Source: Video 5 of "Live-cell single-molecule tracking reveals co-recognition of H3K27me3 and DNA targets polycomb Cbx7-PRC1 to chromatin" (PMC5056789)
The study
The authors track single molecules of the Polycomb proteins Cbx2, Cbx4, Cbx6, Cbx7 and Cbx8 in living mouse embryonic stem (mES) cells, to measure how they move in the nucleus and bind chromatin, and test what affects this.

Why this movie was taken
It is one of a set with one movie per Cbx protein in wild-type (PGK12.1) mES cells, used to sort molecules by diffusion speed. Cbx6 fused to HaloTag is stably expressed at a low basal level (no doxycycline) and labelled with the dye JF549, shown here in green; each spot is meant to be a single labelled molecule. Labelling is kept sparse, typically about 10-50 spots per nucleus. There is no separate DNA or nuclear marker. Imaging is by inclined thin-sheet illumination (HILO) at 37°C, single panel, 30 ms exposures without gaps, 500 frames, clock 0 to 14970 ms. Scale bar 2 µm. The dye can photobleach during imaging.

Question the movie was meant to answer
How do individual Cbx6 molecules move in the cell, and what share of them stay in place or diffuse?

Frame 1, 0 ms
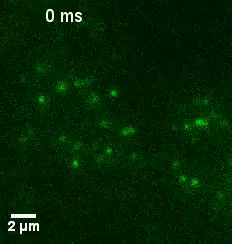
Cbx6 is one of the interchangeable Cbx subunits of PRC1, a Polycomb complex that helps keep developmental genes silent in mES cells. From other work, the Cbx proteins share a chromodomain that reads methylated histone H3 tails and a C-terminal Cbx (PcR) box that binds Ring1a/b, joining them to the rest of PRC1. Cbx6 differs from Cbx7 in that its binding to chromatin in mES cells survives loss of PRC2, so H3K27me3 is probably not its main anchor (PMC5663739). A Cbx6 molecule should therefore alternate between diffusing through the nucleoplasm, colliding briefly with chromatin and binding for longer through PRC1 or another contact. Sparse JF549 labelling of HaloTag-Cbx6 lets the experiment ask how the molecules divide among these states.

At the start, labelled Cbx6 lies in two groups separated by a nearly empty gap: one about 9 µm across, the other cut off by the field edge. These are probably two neighbouring nuclei, although no DNA marker confirms it. Roughly two dozen spots are scattered through them without an obvious pattern. Some are compact, as expected if Cbx6 barely moves during the 30 ms exposure; others are dim and spread, as expected for molecules that diffuse during it or sit out of focus. A few elongated spots could be moving molecules or two close together. One frame cannot separate bound from mobile Cbx6; that needs spots to persist or shift in the next exposures.

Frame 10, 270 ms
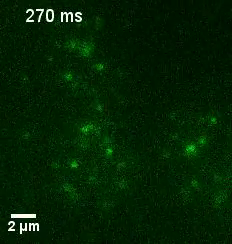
Cbx6 now separates into a small, nearly immobile set and a larger mobile set. In the lower part of the left-hand nucleus, two compact spots hold position within about 0.1 µm through 270 ms, as expected for Cbx6 held on chromatin. A third stays put nearby until 240 ms, then is gone at 270 ms; it could have unbound or moved out of focus, or its dye could have blinked or bleached. In the neighbouring nucleus, one spot probably persists too, though it blurs and dims.

Most other molecules change place or vanish within one to a few exposures, while new, often spread spots appear. That turnover suggests diffusion through the thin focal slice, with only brief stops on chromatin. Which binding partner holds the still ones cannot be seen here.

The left-hand group now extends about 14 µm lengthwise, so the earlier 9 µm describes only its width; it may be an elongated nucleus or more than one.

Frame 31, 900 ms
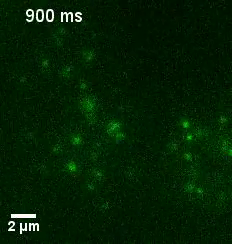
Cbx6 has a rare chromatin-bound state that outlasts 30 ms by far, within a pool that is mostly moving. The two still molecules in the lower left-hand nucleus keep their places through 780 ms, many times longer than the mobile ones, which points to specific retention rather than a chance collision. By 900 ms one is gone, by unbinding, bleaching or leaving focus. The other spot is broader and about 0.25 µm away, so it may have loosened, moved with its chromatin or been replaced by another molecule.

Binding is also renewed. In the neighbouring nucleus one compact Cbx6 appears by 600 ms and a second by 780 ms, and both are still in place at 900 ms. They probably arrived by diffusion and were captured, although the capture itself is not resolved.

Elsewhere molecules keep being replaced by blurred ones at new positions, with no obvious drop in number, so bleaching has not yet visibly depleted the pool.

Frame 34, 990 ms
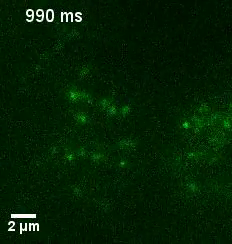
Cbx6's retained population turns over while the rest of the pool keeps exploring. In the neighbouring nucleus, the two compact molecules hold their places through 960 ms; at 990 ms one is gone and the other remains. The survivor is still well within the 0.1 µm or so expected of chromatin-held Cbx6. The loss occurs within one exposure, as expected for unbinding followed by diffusion, but JF549 bleaching or blinking would look the same.

In the lower left-hand nucleus, the broadened spot seen at 900 ms is absent from its place by 930 ms. That makes stable retention there less likely, and favours a molecule that had loosened or was only passing.

Higher in that nucleus, a blurred spot probably represents one Cbx6 shifting by roughly 0.2, 0.5 and then 0.8 µm between exposures. If these are the same molecule, it diffuses at around a few µm²/s. Crowding leaves its identity uncertain.

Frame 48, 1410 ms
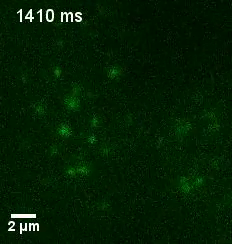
Cbx6's brightest held molecule in the neighbouring nucleus has now been lost, leaving almost all the bright molecules mobile. That molecule, already in place by 780 ms, stays compact and within about 0.1 µm through 1200 ms, then is gone by 1260 ms. Its stay of at least 0.4 s supports chromatin binding. The end could be unbinding, but JF549 bleaching would look the same, so this is only a minimum residence time.

In the left-hand nucleus, no bright molecule clearly keeps its place. The two compact spots at 990 ms are gone by 1050 ms, so they were brief stops at most. A few much dimmer spots do stay put there for over 0.3 s, one of them on the outer side since the start; these could be Cbx6 bound near the edge of the focal slice, or fixed background. Blurred molecules keep appearing at new sites, consistent with diffusion in and out of focus. Two spots low in the neighbouring nucleus at 1350 ms have near counterparts at 1410 ms, shifted by a few tenths of a micron and broader, so they are not firmly held. That nucleus also shows fewer molecules, through early bleaching or chance.

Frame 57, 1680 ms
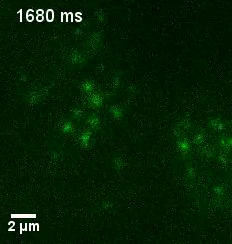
Cbx6 has regained a held molecule in the neighbouring nucleus, showing that chromatin capture continues within a mostly diffusing pool. Three compact molecules there barely shift between 1560 and 1590 ms. By 1620 ms one has lost its place and another, if it is the same molecule, has jumped about 0.7 µm. The third stays within about 0.1 µm through 1680 ms, so it has been retained for at least 120 ms. The contrast suggests brief stops alongside firmer binding.

Near the inner edge of the left-hand nucleus, one probable Cbx6 stays compact and drifts only 0.1–0.2 µm per exposure from 1560 to 1620 ms. By 1680 ms its likely counterpart is broader and over 0.5 µm away, as expected if a transient contact gave way to diffusion. Other molecules there keep changing places.

The neighbouring nucleus again shows many molecules, so its earlier dip was probably molecules moving through the focal slice rather than lasting bleaching.

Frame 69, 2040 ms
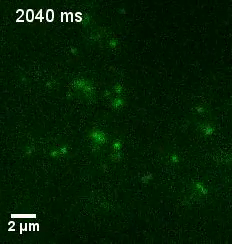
Cbx6 gains several new holds within about 0.1 s, though most molecules still diffuse. In the neighbouring nucleus, on the side facing the gap, a compact molecule appears by 1740 ms and stays within about 0.1 µm through 2040 ms. This stay of at least 300 ms suggests chromatin binding. The molecule retained there at 1680 ms is no longer distinct by 1740 ms, so one hold has ended as another began.

Near the lower inner edge of the left-hand nucleus, one probable Cbx6 shifts 0.2–0.3 µm per 60 ms after 1860 ms, then barely moves from 1980 to 2040 ms, as if settling onto chromatin.

Two dim spots on the outer and upper sides of that nucleus are absent at 1500 ms, appear by about 1740 ms and then hold through 2040 ms. Their sudden arrival fits single Cbx6 molecules captured slightly out of focus better than fixed background, although a small focus change could also bring fixed spots into view.

Broad, shifting molecules elsewhere still change places within 60 ms.

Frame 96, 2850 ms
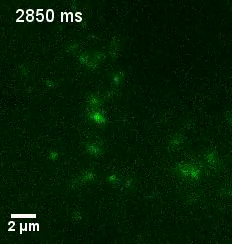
Cbx6 holds three molecules in the left-hand nucleus for several hundred milliseconds or more. In its lower part, one compact molecule occupies nearly the same place from about 2010 to 2850 ms, drifting only about 0.2 µm overall, as expected if it rides on slowly moving chromatin. This roughly matches the longest bright holds at the start of the movie. At 2310 ms its spot is brighter and slightly offset, probably because a second Cbx6 overlaps it.

On the inner edge of that nucleus, another molecule stays within about 0.1 µm in every exposure from 2160 to 2610 ms. At 2580 ms the spot looks stretched because a second molecule passes beside it; by 2610 ms the two are separate and the first is still in place. At 2640 and 2670 ms only a dimmer spot lies 0.3–0.4 µm away, and by 2700 ms it is gone, so the held molecule may have been released and moved off, though another passing molecule would look the same.

The probable settling near the lower inner edge did not last: that spot is gone by 2160 ms, as is the molecule held in the neighbouring nucleus. There, broad, shifting signals now dominate, consistent with diffusion. The dim outer spot stays in place throughout, now for over 1.1 s, longer than any bright hold.

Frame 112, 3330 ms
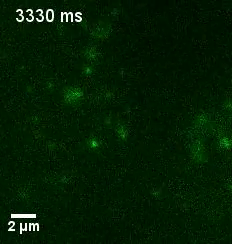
Cbx6 is captured again in the left-hand nucleus just as its older holds end. The site of the molecule retained since about 2010 ms is empty by 3000 ms, through unbinding, bleaching or leaving focus. Two new stops follow. On the outer side of the nucleus, a compact molecule stays within 0.2 µm or so from 3090 to 3240 ms and is gone by 3330 ms. More centrally, another is absent at 3090 ms, present by 3180 ms and still within about 0.15 µm at 3330 ms. Holds of at least 150 ms point to chromatin binding.

Between these states, one probable central molecule shifts about 0.5 µm per 60–90 ms, then 0.9 µm by 3090 ms, as if making repeated weak contacts.

The dim outer spot has now stayed in place since about 1.7 s. Because it appeared partway through, very stable Cbx6 binding fits it better than fixed background. A second dim spot, toward the gap, also holds its place. In the neighbouring nucleus, broad signals keep changing position, so diffusion dominates there.

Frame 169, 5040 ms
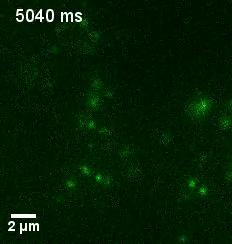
Cbx6 keeps cycling between diffusion and chromatin capture, and holds of a few hundred milliseconds recur in the left-hand nucleus. The central molecule caught by about 3180 ms stays within about 0.1 µm until about 3690 ms and is then lost, a hold of roughly 0.5 s, with bleaching still a possible end.

From 3900 to 4470 ms, broad signals at changing places dominate, as expected for diffusing molecules, though two brighter molecules pause for about 0.2 s, one near the inner edge and one lower down. A new compact Cbx6 then appears low in that nucleus by 4560 ms and is present in every exposure to 5040 ms, so it is probably bound rather than repeatedly recaptured. Two compact molecules sit close together in the neighbouring nucleus at 5040 ms; one has held its place since about 5010 ms, and the other is new.

Two separate dim spots persist in the left-hand nucleus. The one on the upper outer side stays within about 0.1 µm for 3.3 s in all, as expected for very stable binding; the one toward the gap recurs too and could be the same or fixed background. Both nuclei still show many molecules, so bleaching has not obviously emptied the pool.

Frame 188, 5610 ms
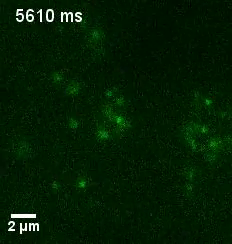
Cbx6 now gives sustained holds in both nuclei, while one very long hold ends. In the lower left-hand nucleus, the compact molecule seen at 5040 ms stays in place through 5370 ms and is gone by 5430 ms; present in every exposure since 4560 ms, it was held for about 0.8 s. Beside it, another holds within 0.2 µm from 5220 to 5580 ms.

In the neighbouring nucleus, one of the two molecules stays put through about 5520 ms, roughly half a second, so it was probably chromatin-bound. The other leaves its place after a single exposure. A compact spot pauses there again from 5370 to 5460 ms, more likely a second brief visit than one molecule blinking, though neither is excluded. Higher up, another molecule settles at about 5070 ms and is retained through 5610 ms.

Broad central signals rearrange between samples, as expected for diffusion. The dim spot on the upper outer side of the left-hand nucleus, in place since about 1.7 s, disappears after 5100 ms. A hold of about 3.4 s that both begins and ends is hard to explain as fixed background and fits one stably bound Cbx6, lost by unbinding, bleaching or defocus. The separate dim spot toward the gap continues.

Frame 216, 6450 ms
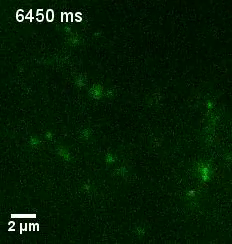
Cbx6 now shows two strong holds at once, one in each nucleus, while most other molecules keep diffusing. In the neighbouring nucleus, the molecule retained since about 5070 ms is still present at 6450 ms. It has drifted only about 0.25 µm, as expected if it rides on slowly moving chromatin. At about 1.4 s, with a spot in nearly every exposure, this is the longest hold of a bright molecule so far; repeated recapture is therefore unlikely.

On the gap-facing side of the left-hand nucleus, another Cbx6 stays within about 0.1 µm from 5580 to 6330 ms. By 6450 ms it is gone, by unbinding, bleaching or leaving focus, so about 0.75 s is a minimum residence time.

Lower in that nucleus, compact spots seen at 5880, 6030 and 6300 ms do not keep their places in the next samples, suggesting brief stops. The bright, lobed signal new low in the neighbouring nucleus could be two close molecules or one moving. The dim spot toward the gap still holds its place, and could be long-bound Cbx6 or fixed background.

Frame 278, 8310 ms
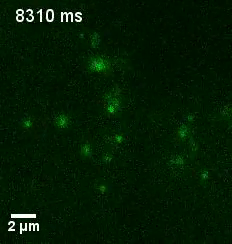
One Cbx6 completes the longest bright retention so far, and two new holds begin, while most other molecules relocate between samples. In the neighbouring nucleus, the molecule held since about 5070 ms keeps its place through 7170 ms, about 2.1 s, as expected for stable chromatin binding. At 7200 ms a spot lies about 0.3 µm away and by 7230 ms it is gone, so it may have been released, though another molecule passing is possible. A compact spot seen near its place at 7680 ms lasts only one exposure, so it was a passing molecule rather than the same hold. Lower on the gap-facing side, another molecule takes up a place at about 8010 ms and keeps it through 8310 ms.

In the left-hand nucleus, one molecule stays within about 0.2 µm for roughly 0.2 s, from 6660 to 6870 ms. On the outer side, a compact molecule arrives at 7950 ms, shifts by a few tenths of a micron over the next five exposures, then holds within about 0.1 µm, as if settling onto chromatin.

Visible molecules dip at 7380 ms and recover, so that dip was chance. The diffuse glow of both nuclei has nevertheless fallen by roughly 40% since the start, suggesting gradual JF549 bleaching. The dim gap-facing spot persists until a broad signal obscures it at 8310 ms.

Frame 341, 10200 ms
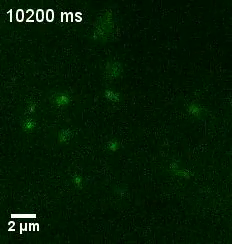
One Cbx6 on the outer side of the left-hand nucleus now gives the longest bright hold yet, while most others still exchange between samples. Its compact spot is present in nearly every exposure from 7950 to 10200 ms, drifting only about 0.2 µm once settled, for about 2.2 s. Freely diffusing Cbx6 would leave that spot within tens of milliseconds, so stable binding to slowly moving chromatin is likely, and gaps long enough for repeated capture are not seen.

In the neighbouring nucleus, the molecule that took up its place at about 8010 ms keeps it until 9270 ms and is gone by 9300 ms, a second hold of at least 1.2 s. Other spots there relocate, and broad signals in both nuclei suggest diffusion.

The dim gap-facing spot reappears between overlapping signals, still in place. About a dozen molecules are visible, against roughly two dozen at the start. Counts averaged over many exposures fall in both nuclei together with the diffuse glow, so gradual JF549 bleaching is the likely cause.

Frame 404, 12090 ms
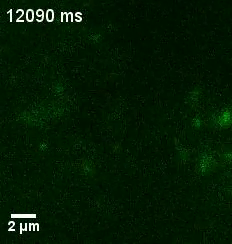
Cbx6's longest bright hold and its longest dim one both end here, while capture continues. The outer molecule stays within about 0.15 µm through 10860 ms, about 2.9 s in all. It dims to roughly 60% from about 10350 ms without moving, as expected if it drifts slightly out of focus, then is lost by 10920 ms. By 11160 ms only a broad spot lies about 0.7 µm away, which could be that molecule released or another passing; bleaching would also end the hold.

Toward the gap in that nucleus, the dim spot followed since about 2 s keeps its place until 11340 ms and is gone by 11400 ms. So abrupt a loss fits a single dye better than fixed background: possibly one Cbx6 bound for about 9 s, though dye stuck elsewhere in the cell or successive molecules at one site are possible. Lower on the outer side, another dim one holds from 11340 to 12000 ms, about 0.7 s. Near the top, a further dim spot recurs and has not yet ended, so it could be bound Cbx6 or fixed background.

In the neighbouring nucleus, bright molecules pause for 0.2 s or less, but a dim one on the upper gap-facing side stays within a few tenths of a micron from about 11700 ms. Visible molecules fall to about ten, in line with continued bleaching.

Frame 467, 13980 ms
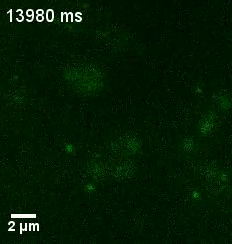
Cbx6 now gives a longer hold in the neighbouring nucleus, against continued exchange elsewhere. On its upper gap-facing side, the small dim spot present since about 11700 ms becomes clearer and stays within about 0.2 µm through 13980 ms. Seen in most exposures for more than 2 s, it fits stable chromatin binding. Lower there, compact spots recur within a broader 0.3–0.6 µm, so they may be loosely held or successive molecules.

In the left-hand nucleus, the hold low on the outer side is gone by 12420 ms. Near the lower inner edge, a dim spot keeps roughly the same place for most of the interval, a probable hold of about 2 s. Compact spots near the bottom relocate between samples, suggesting brief stops, while the 3 µm-wide glow higher up is probably one or more out-of-focus molecules.

The dim top spot recurs through 13950 ms and fades into a smear at 13980 ms; a single faint exposure does not decide between long-bound Cbx6 and fixed background. The gap-facing spot has not returned since its loss. Averaged over the interval, about half as many molecules are visible as at the start, and the diffuse glow has halved too, so lasting JF549 bleaching is now well supported.

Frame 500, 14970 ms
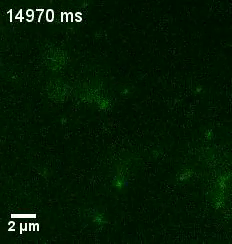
Cbx6 ends the movie as it began, with a few chromatin-held molecules in a mostly moving pool. Two small spots in the upper half of the left-hand nucleus, one toward the gap and one toward the outer side, appear just after 13980 ms, within about 60 ms of each other, and stay within about 0.2 µm through 14970 ms. Each probably marks Cbx6 bound for at least 0.9 s. Their appearance argues against fixed background, though they are dim and a small focus change could have revealed both.

In the neighbouring nucleus, the dim molecule held since about 11700 ms is still in place at the end, about 3.3 s. It fades around 14460 ms but remains detectable, so slight defocus is more likely than release and recapture.

Lower in the left-hand nucleus, brighter and often broad signals relocate in every sample, fitting diffusion with brief stops. The dim spot at the top of that nucleus is faint but still present. About a dozen molecules remain visible, roughly half the starting number, so bleaching has thinned the pool without emptying it. The holds cut off here are minimum residence times, and the bound share needs frame-by-frame tracking.

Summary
Cbx6, a chromatin-associated subunit of PRC1, behaved as a mostly mobile pool from which a few molecules at a time were held, probably on chromatin. Throughout, most molecules in the two probable nuclei changed place or vanished between exposures, and many were blurred, as expected for diffusion through a thin focal slice. Held molecules stayed compact within about 0.1–0.25 µm. Bright holds lasted from about 0.1 s to 2.9 s: two ended at 840–870 ms, and longer ones ran from about 2010 to 2970 ms in the left-hand nucleus, 5070–7170 and about 8010–9270 ms in the neighbouring one, and 7950–10890 ms in the left-hand one. Dimmer stationary spots, probably held near the edge of focus, lasted longer: one for 3.4 s (1710–5100 ms), another toward the gap from about 2 s to 11.4 s, and one in the neighbouring nucleus from 11.7 s to the end. Their appearance or sudden loss fits single dyes better than fixed background, although dye stuck in the cell is not excluded. New holds kept appearing as old ones ended, which fits repeated exchange between diffusion and binding. Visible molecules and diffuse glow both fell by about half, pointing to gradual JF549 bleaching.

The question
The movie answers this partly. It shows that Cbx6 has at least two behaviours: most molecules move, and a minority stay in place. Among clearly detected spots, about 28% had a spot within 0.2 µm in the next exposure (about 2% expected by chance), and about 12% after 300 ms; in the companion H2A movie, where most molecules are bound, the figures were about 85% and 70%. These are not bound fractions: fast molecules blur or escape detection, bleaching removes held ones, and some fixed spots may be background. Single movies of Cbx6 in Eed and Ezh2 knockout cells did not show fewer stationary spots (about 44% and 46% after one exposure), which gives no sign that these holds need H3K27me3, in line with PRC2-independent Cbx6 binding reported elsewhere (PMC5663739). Exact shares and diffusion coefficients need tracking of many cells.

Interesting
1. Cbx6's bright holds ranged from about 0.1 to 2.9 s, which could mean brief nonspecific contacts alongside specific binding. Confidence is low to moderate: stably bound H2A in the companion movie lost half of its stationary spots in about 1.2 s, so bleaching probably ends many long holds. Time-lapse imaging with dark intervals, comparing wild-type Cbx6 with chromodomain and Cbx-box mutants, would test it.

2. Arrival and release were sometimes caught. One molecule shifted a few tenths of a micron for about five exposures at 7950 ms before settling for almost 3 s; another, held at 2160–2610 ms, had a dimmer counterpart 0.3–0.4 µm away for two exposures before it was gone. Cbx6 may pass through a weakly bound state, or other molecules may have passed. Confidence is low; faster stroboscopic tracking with sparser labelling would help.

3. The longest-lived spots were dim. Cbx6 at the edge of the light sheet may bleach more slowly and so reveal binding times that bright molecules cannot, or these may be dye fixed to other structures. Confidence is low; a DNA marker and lower laser power would separate the two.

